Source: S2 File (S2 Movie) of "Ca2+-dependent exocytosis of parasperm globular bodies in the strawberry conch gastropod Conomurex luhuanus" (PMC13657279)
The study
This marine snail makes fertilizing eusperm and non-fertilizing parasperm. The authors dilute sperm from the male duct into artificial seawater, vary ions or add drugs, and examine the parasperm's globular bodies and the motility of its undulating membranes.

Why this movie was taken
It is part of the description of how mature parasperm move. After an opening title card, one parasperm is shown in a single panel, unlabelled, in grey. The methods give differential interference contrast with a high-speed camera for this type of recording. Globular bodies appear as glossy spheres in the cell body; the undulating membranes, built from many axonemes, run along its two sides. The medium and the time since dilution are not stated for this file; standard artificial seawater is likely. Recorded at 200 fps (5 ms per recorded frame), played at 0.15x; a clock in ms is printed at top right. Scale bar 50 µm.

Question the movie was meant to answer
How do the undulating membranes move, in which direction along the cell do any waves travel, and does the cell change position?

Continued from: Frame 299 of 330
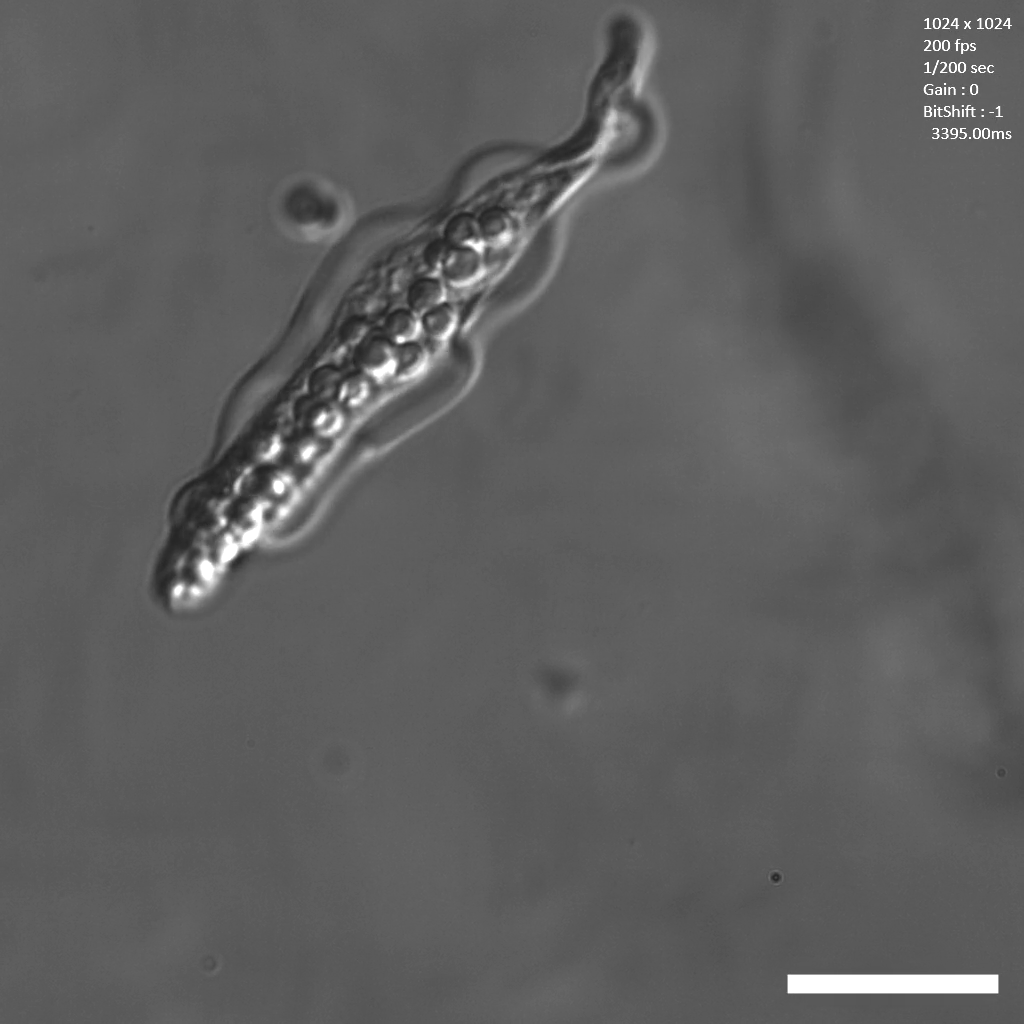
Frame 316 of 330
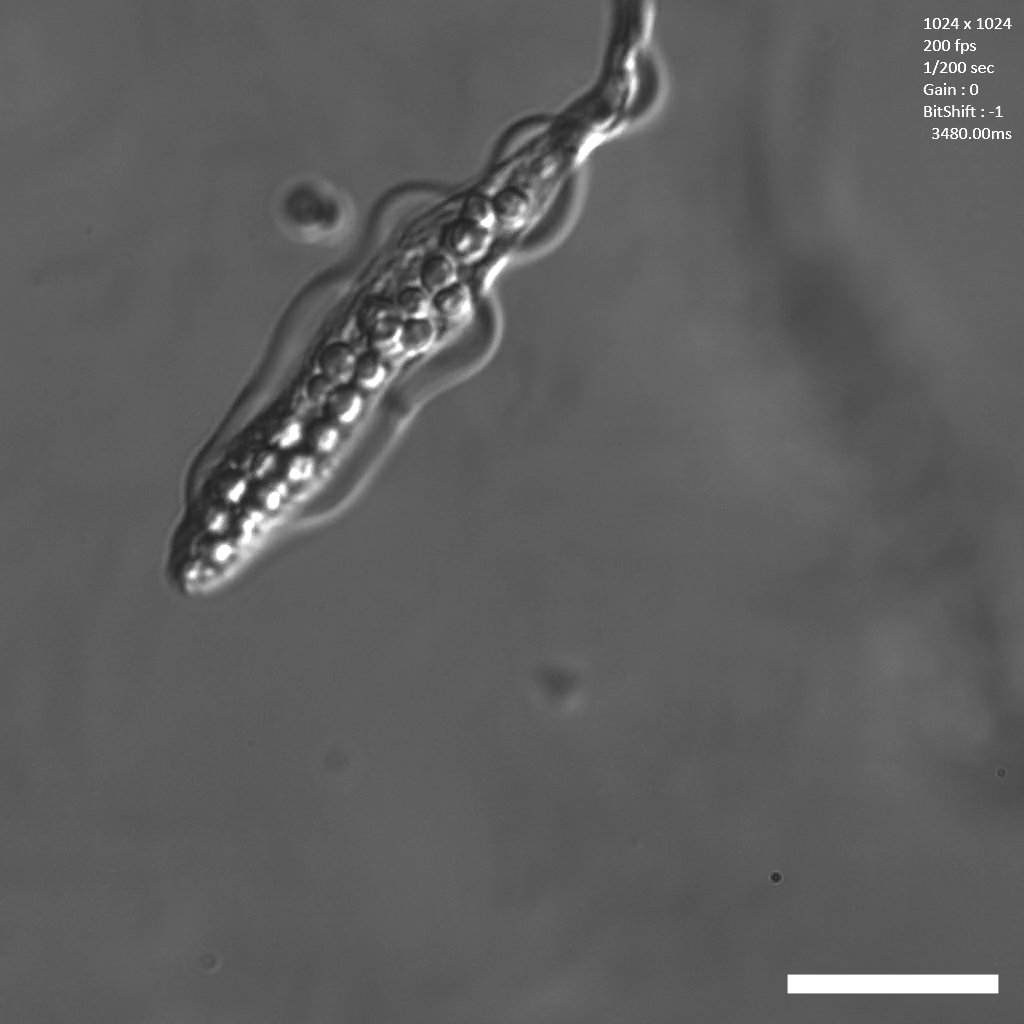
The parasperm's membranes keep up their rearward waves and the cell continues tip-first. Its foremost globular bodies and trailing end both advance about 6 µm in 85 ms, near 70 µm/s. The body axis changes little further but does not swing back, so the turn of about 4° that built up over the last two intervals was a lasting change of heading rather than a wobble.

On the more visible flank, one notch slides about 35 µm rearward in 55 ms, near 650 µm/s, into the place its predecessor held relative to stationary particles. The cell has meanwhile advanced about 4 µm, so the pattern is slightly past one beat relative to the body. The axonemes therefore beat about 21 times per second.

Bends still pass onto the narrow neck from the leading end, although the tip itself has now left view. The outline narrows over the neck and foremost globular bodies while it broadens toward the rear, so the next stage of rolling again begins at the front. The foremost globular bodies stay intact and keep nearly their arrangement, while the opposite membrane's front loops stand out more.

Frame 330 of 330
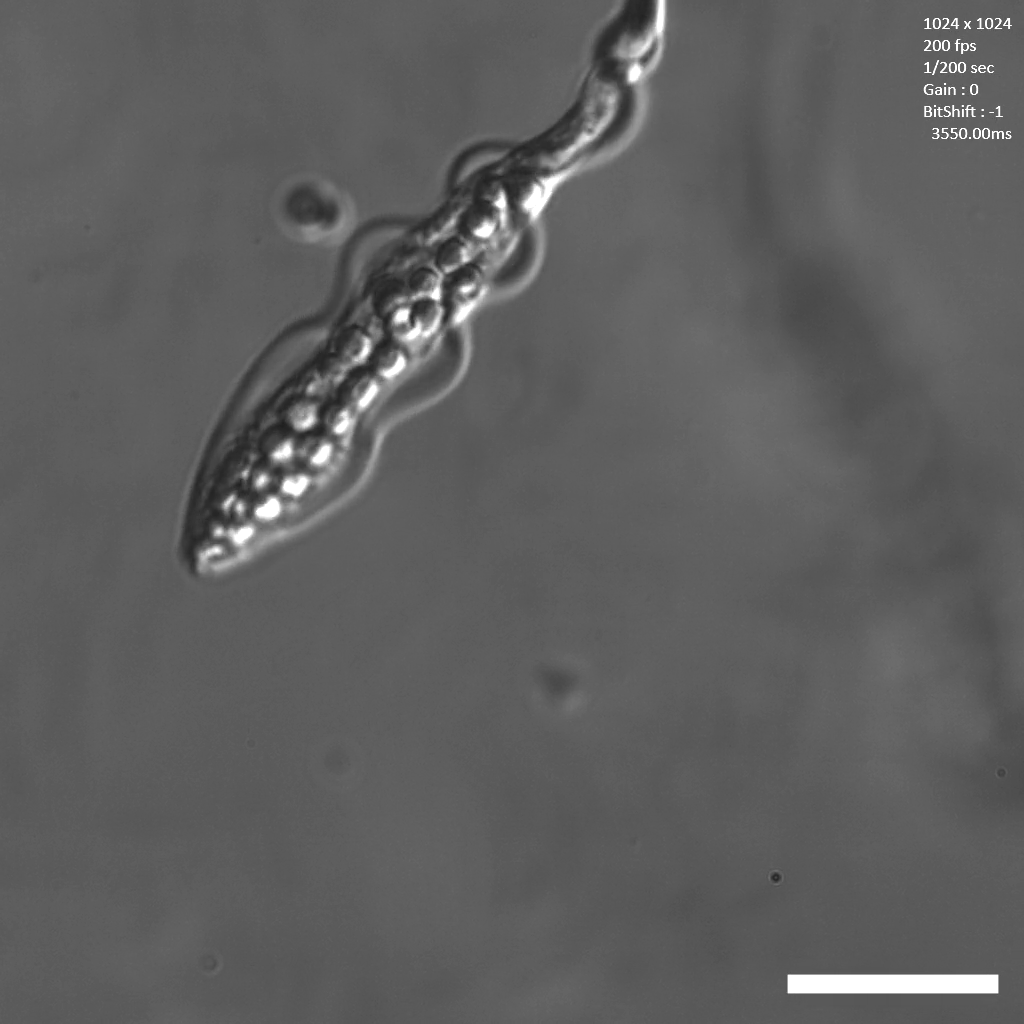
The parasperm ends the recording as it has swum since I could first measure it, tip-end first on waves running rearward along both undulating membranes. Over 70 ms its trailing end and foremost globular bodies advance about 5 µm, near 70 µm/s. On the more visible flank a notch slides about 30 µm in 45 ms, at roughly 650–700 µm/s, and membrane shapes on both flanks return after 45–50 ms at three successive phases, giving 20–22 beats per second. Dynein-driven bending is therefore sustained, and most wave motion is still lost as slip.

Rear notches on that flank deepen at matching phase while nearby globular bodies change appearance, so rolling continues. The globular bodies in view stay intact, so swimming needs no visible discharge.

"Backward" fits the anatomy: the leading end is the flattened, globule-poor one that earlier work defines as posterior, and the globule-packed anterior trails (PMC9271582). That study also saw other parasperm of this species swim forward with waves running from the anterior, so wave direction and swimming direction reverse together across cells. No reversal appears here, so this cell cannot show the switch itself, nor what couples the axonemes.

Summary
The parasperm swims by passing bends along two undulating membranes. From general axoneme biology, ATP-powered dynein sliding probably produces these bends, with many axonemes acting together. From its first appearance (frame 61, 2205 ms on the clock) to 3550 ms it travels with its narrow, flattened, globule-poor tip leading.

Bends arise near that tip, swell over the neck and run rearward past the fluid at about 600–700 µm/s, repeating 20–22 times per second. The foremost globular bodies advance about 92 µm past stationary particles in 1345 ms, near 70 µm/s, or some 3 µm per beat. Most wave motion is therefore lost as slip in viscous water.

The cell also rolls, about half a turn in 0.8 s. Speed falls gradually from about 80 µm/s near 2900 ms to about 50 µm/s near 3300 ms, then recovers to near 70, without a change in beat. The heading turns by about 4° after 3250 ms and stays turned. The globular bodies in view remain intact. In the companion recording, a discharging body loses its glossy contrast within about 80 ms; nothing like that is seen here.

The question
The movie answers all three parts. Both membranes carry travelling waves from the leading tip toward the globule-packed trailing end, opposite to swimming, at every time measured; single bends can be followed along most of the cell for over 200 ms (frames 99–142 and 144–188). The cell does change position: tip, globular bodies and trailing end move together, and its visible length stays near 181 µm. "Backward" is also justified, because earlier work on this species defines the flattened, streaked end as posterior and the globule-packed end as anterior (PMC9271582). That study reported the same pairing of posterior-born waves and backward swimming, at a slower 24.5 ± 10.6 µm/s, and slower forward swimming with waves from the anterior. No reversal occurs in this cell.

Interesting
1. The waves probably start at the far ends of the axonemes. Bends form beside the posterior tip (frames 150–162), whereas axonemes in this species grow from the anterior (PMC9271582). I am sure of where the bends appear, less sure of axoneme polarity at that spot. Electron microscopy of the tip, and varying calcium while filming a single cell, would test what chooses the starting end.

2. The membranes probably form a twisted, rolling ribbon. The outline widens and narrows in turn from front to rear: widest at the front near frames 104–116, at mid-body near 130–142 and at the rear near 160–180, and mid-body widest again near 300. The tip's curve swaps sides meanwhile. The order suggests a twist of about 60° over 100 µm. Confidence is fairly high for rolling, moderate for the angle. Rolling also explains why loops fade from view without weaker beating. Three-dimensional tracking would test it.

3. The membranes beat at similar rates, within about 1 per second, but locking is not shown. The offset between flanks drifts from nearly opposite phase (frames 85–100) to nearly in step over the body (frames 190–205) and back (frame 280), together with the roll, so outline timing alone cannot separate slipping from changing view. Damaging one membrane locally by laser and timing the other would help.

